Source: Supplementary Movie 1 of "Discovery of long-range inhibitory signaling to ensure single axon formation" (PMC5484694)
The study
The authors use cultured hippocampal neurons from embryonic day 15 mice to ask how a neuron comes to have one axon while its other short processes (minor neurites) do not become axons. They apply substances locally to the axon terminal through a micropipette and follow signals inside the cell.

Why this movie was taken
It is the control for local application of the neurotrophin NT-3. Here only PBS (buffer) was applied to the axon terminal. The neuron, at 3 days in culture, was loaded with the calcium indicator dye Cal-520. Pseudocolour represents calcium concentration; no colour key is visible in the two frames seen. Single panel, one frame every 2 s, 26 frames in the file. No clock, scale bar or pipette label is visible in those frames, so the moment of application relative to the first frame is unsure. The paper describes such neurons as having a cell body, one axon and several minor neurites, but these are not labelled in the frames seen.

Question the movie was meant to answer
Does the calcium signal change anywhere in the neuron when PBS is applied to the axon terminal, and if so where and when?

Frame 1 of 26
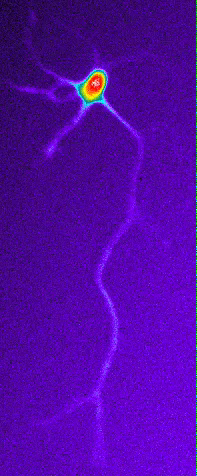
This young hippocampal neuron has already polarised: one process has far outgrown the others and is evidently the axon, running a long, gently winding course from the cell body and forking near its far end. Several much shorter processes, presumably the minor neurites, radiate from the soma, and one ends in a slightly brighter, thickened tip, probably a growth cone.

A neuron at this stage keeps cytosolic calcium low by pumping it out across the plasma membrane and into the endoplasmic reticulum, so that opening channels or releasing stores produces a sharp signal. In other work, neurotrophins such as NT-3 activate Trk receptors, which can release stored calcium through PLCγ and IP3. The wider question is whether a signal received at the axon terminal can reach the soma and restrain the minor neurites. PBS tests whether fluid flow or buffer alone disturbs calcium.

Cal-520 signal is strongest in the soma, falls steeply where the processes leave it, and stays low along axon and neurites, with no distinct hotspot along the axon. This is probably a resting pattern, but Cal-520 is a single-wavelength dye, so the thick soma also looks bright because it holds more dye; only changes from this baseline will reveal calcium signalling.

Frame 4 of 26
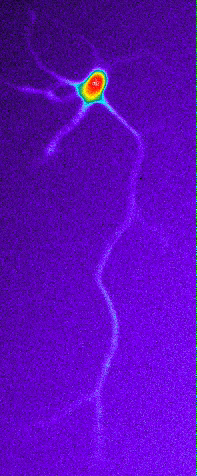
The neuron holds its calcium at rest over these 6 seconds. The soma keeps the same high Cal-520 signal, its peak only flickering slightly, and no rise starts at the axon terminal or travels toward the cell body. The minor neurites, including the one with the thickened tip, also stay at their starting level.

The axon looks marginally brighter now, but the cell-free background has risen with it, so this is probably not calcium entry. A small bright spot on the distal axon, just before the fork, is faint and does not spread; it could be a slight swelling holding more dye, or noise.

Steady signal suggests that calcium pumping and leak are balanced. Because the moment of PBS application is unknown, this stretch may be only baseline, so it cannot yet show that the neuron ignores buffer.

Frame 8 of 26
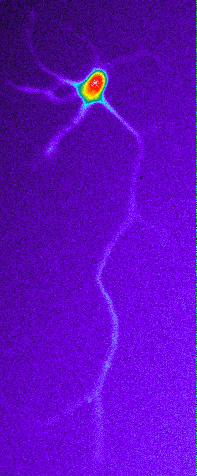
The neuron stays at its resting calcium level for another 8 seconds. The Cal-520 signal at the centre of the soma rises and falls by only a few per cent without building up, and nothing starts in the distal axon and moves inward. The axon and minor neurites dip and recover together by roughly 5% over two frames. That is barely above the noise and could be a slight change in illumination, or a very small cell-wide calcium fluctuation.

The faint spot on the axon shaft before the fork is still there, which favours a small dye-filled swelling over noise. A second faint spot now appears where the side branch leaves the fork, where none stood out at the start. It stays confined there, and could be dye-filled cytoplasm or an organelle gathering at the branch point, or a small local calcium rise.

A wave need not be seen travelling to be detected. In the companion recording of a neuron given NT-3, axon, soma and minor neurites brighten together within one frame and are dim again by the next. Nothing of that kind has happened here, although buffer may not yet have reached the terminal.

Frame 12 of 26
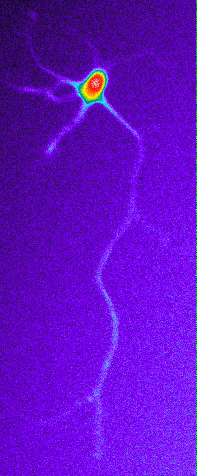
The neuron shows no large calcium response, but much of it brightens very slightly together at the end of these 8 seconds. After a small dip, the axon shaft rises to about 6-8% above its trend in the last two frames. The soma rises by 2-3%, and the minor neurites, including the thickened tip, by a few per cent. The soma's larger bright patch belongs to this small shared rise rather than to an isolated somatic event.

The surrounding background does not rise with it, so a simple lamp change is not the obvious cause. It could be a minute cell-wide calcium fluctuation, but a small illumination or focus change is not excluded. No compartment clearly leads, so nothing shows that it began at the axon terminal. In the companion NT-3 recording the axon brightens by roughly 50-190% in its stronger events, so this is at most a ripple on the resting level.

The spot at the distal branch point has become clearer than when it appeared and stays in place without spreading. A swelling present from the start would not have emerged this way; dye-filled cytoplasm or an organelle collecting there is likelier, though a local calcium rise remains possible.

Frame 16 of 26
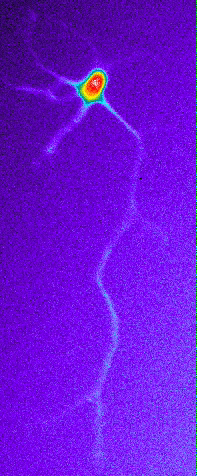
The neuron remains at resting calcium about 30 seconds into the recording. The slight shared brightening of soma and axon has subsided, the soma's Cal-520 signal varies by only about 1%, and no rise moves along the axon shaft toward the cell body.

The thickened tip of the minor neurite fades slowly by about a tenth relative to its surroundings, so it does not behave like a growth cone starting its own calcium transient. In the last frame a faint small patch appears just beyond the tip, separated from it by a dim gap. It could be the edge of a growth cone filling with a little dyed cytoplasm, but one frame cannot establish this.

The cell-free background brightens by the end, yet the axon shaft keeps the same signal above it, so this is not calcium entering the neuron. The axon terminal is slightly raised in the last frame only, by no more than it was near the start of the movie, and the soma does not follow. A weak, brief terminal signal could therefore be hidden, but a cell-wide response should have been visible.

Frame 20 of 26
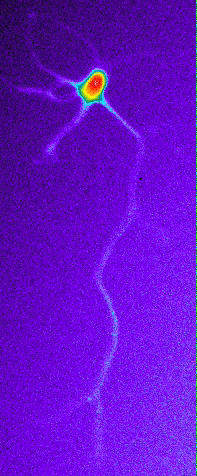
The neuron is still at resting calcium after about 38 seconds. The soma's brightest core shrinks and recovers between frames, and ends slightly smaller than it began; its overall signal changes by no more than about 3%. No Cal-520 rise starts in the distal axon or moves along the shaft. The background around the distal axon is now a little lower, and still no raised signal appears in the terminal.

The minor neurite's thickened tip keeps its level within the noise. The faint patch just beyond it comes and goes in the same place and is clearest at the end. That recurrence favours the thin, motile edge of a growth cone, which holds too little dye to show steadily, over noise alone. It is too weak to read as a calcium change.

The spot at the branch point now holds its brightness and place without spreading, so it is not a brief transient; a pocket of dye-filled cytoplasm or an organelle at the branch is the likelier reading. Holding calcium this steady fits a cell in which neither channels nor stores have been triggered on a large scale, though the time of PBS application remains unknown.

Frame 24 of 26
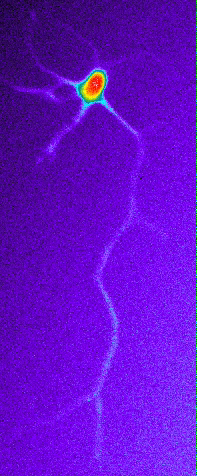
The neuron's calcium stays at rest about 46 seconds into the recording, while two of its minor neurites appear to be rearranging. The Cal-520 signal in the soma varies by under 2%, and nothing brightens in the distal axon and travels inward. The terminal keeps its level within the noise.

At the neurite with the thickened tip, the faint patch beyond it has become a small, compact protrusion over the last three frames, about twice as strong as most earlier glimpses. The tip behind it does not brighten, so this looks like dye-filled cytoplasm entering a growth-cone edge rather than calcium rising. Actin assembly, which remodels such edges in other neurons within seconds, is probably responsible, although a small focus shift could contribute.

The minor neurite that loops near its base changes too. Its shaft had carried a brighter swelling about halfway out; over these frames the swelling fades to the level of its neighbours while the shaft farther out gains signal. Cytoplasm or organelles have probably moved outward along it, since a calcium rise would add signal rather than shift it. Ordinary neurite motility seems to continue without a detectable cell-wide calcium signal.

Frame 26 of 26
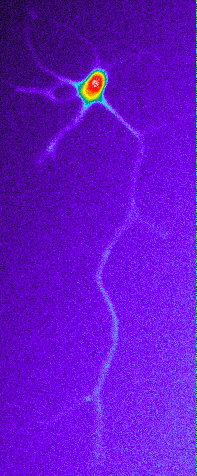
The neuron ends the recording, about 50 seconds in, still at resting calcium. The soma's brightest core enlarges slightly in the last frame as the axon brightens by about 5%, another small shared change no larger than the earlier ones and without a preceding rise in the terminal. The spot at the distal branch point stays in place and neither the branch nor the terminal brightens around it.

The small protrusion beyond the minor neurite's thickened tip is still present in both last frames, at nearly the strength it had reached, although its outline changes. This supports a motile growth-cone edge. In the looped minor neurite the former swelling remains evened out along the shaft, so that redistribution also lasted.

Across the movie, no large calcium signal spreads from axon terminal to soma or minor neurites, and no flash fills the whole cell. If PBS reached the terminal, buffer and flow probably did not trigger large-scale calcium entry or store release. Weak terminal signals could be missed, and this control alone does not show that the cell could have responded to NT-3.

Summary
This polarised neuron kept one long, forked axon and several short minor neurites close to resting calcium throughout the 50 s recording. Resting calcium is known to reflect a balance between leak and pumping, out of the cell and into the endoplasmic reticulum. Opening channels or releasing stores on a large scale would upset that balance and raise the Cal-520 signal.

No such upset appeared. The soma stayed the strongest source, probably largely because its thickness holds more dye, and its signal varied by only about 3%. Relative to local background the axon shaft varied by under 10%, and the terminal showed no sustained rise. Soma and axon fluctuated partly in step, most clearly at 20-22 s, but only slightly. The cell-free background rose by about a quarter to a third over the first 30 s, so apparent axon brightening over that time is not evidence of calcium entry.

The neuron was not static. A spot emerged at the distal branch point at about 12-14 s and stayed. From about 30 s a small protrusion appeared beyond one minor neurite's thickened tip and was strongest from about 46 s to the end. From about 42 s a swelling in the minor neurite that loops near its base evened out. None was accompanied by a large calcium rise.

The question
No large, sustained or spreading calcium change was seen in the terminal, axon, soma or minor neurites. The companion NT-3 recording shows what a response would look like: axon, soma and minor neurites brighten together within single frames, the axon by roughly 50-190% in the stronger events. Later work by review describes these as long-range waves from nascent axon to cell body (PMC6491837). Nothing near that size occurs here.

The movie answers the question partly. It argues well against a large response, but a weak terminal signal could be lost in the noise and uneven background, and a transient shorter than 2 s could fall between frames. The moment and delivery of PBS are not visible, and this cell is not shown to be able to respond to NT-3.

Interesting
1. Two minor neurites seem to remodel at resting calcium: one gains a small protrusion beyond its tip, and the looped one loses its swelling while its outer shaft gains signal. Cytoplasm or organelles probably moved outward. Confidence is moderate that the changes are real, low as to cause. A membrane or actin marker with a calcium-insensitive dye would test this.

2. The spot where the side branch leaves the distal axon is absent for the first 10 s, then stays in nearly the same place. It may be cytoplasm or an organelle gathering at the branch, but a small standing calcium elevation is possible. Confidence is moderate that it is real, low as to its cause. Ratiometric calcium imaging with mitochondrial and ER markers would separate these.

3. The small shared fluctuations of soma and axon are larger than chance would give and do not follow the background. They could be minute spontaneous calcium changes, or illumination changes that the background's own variation hides. Confidence is low. A calcium-insensitive dye imaged in the same cell would decide.

4. Two faint, thin processes seem to leave the axon, one at its first bend and one at mid-shaft, the latter visible throughout. They could be early collaterals or a neighbouring cell's fibres. Confidence is low to moderate. A membrane label in this cell alone, followed for hours, would show whether they belong to the axon and grow.

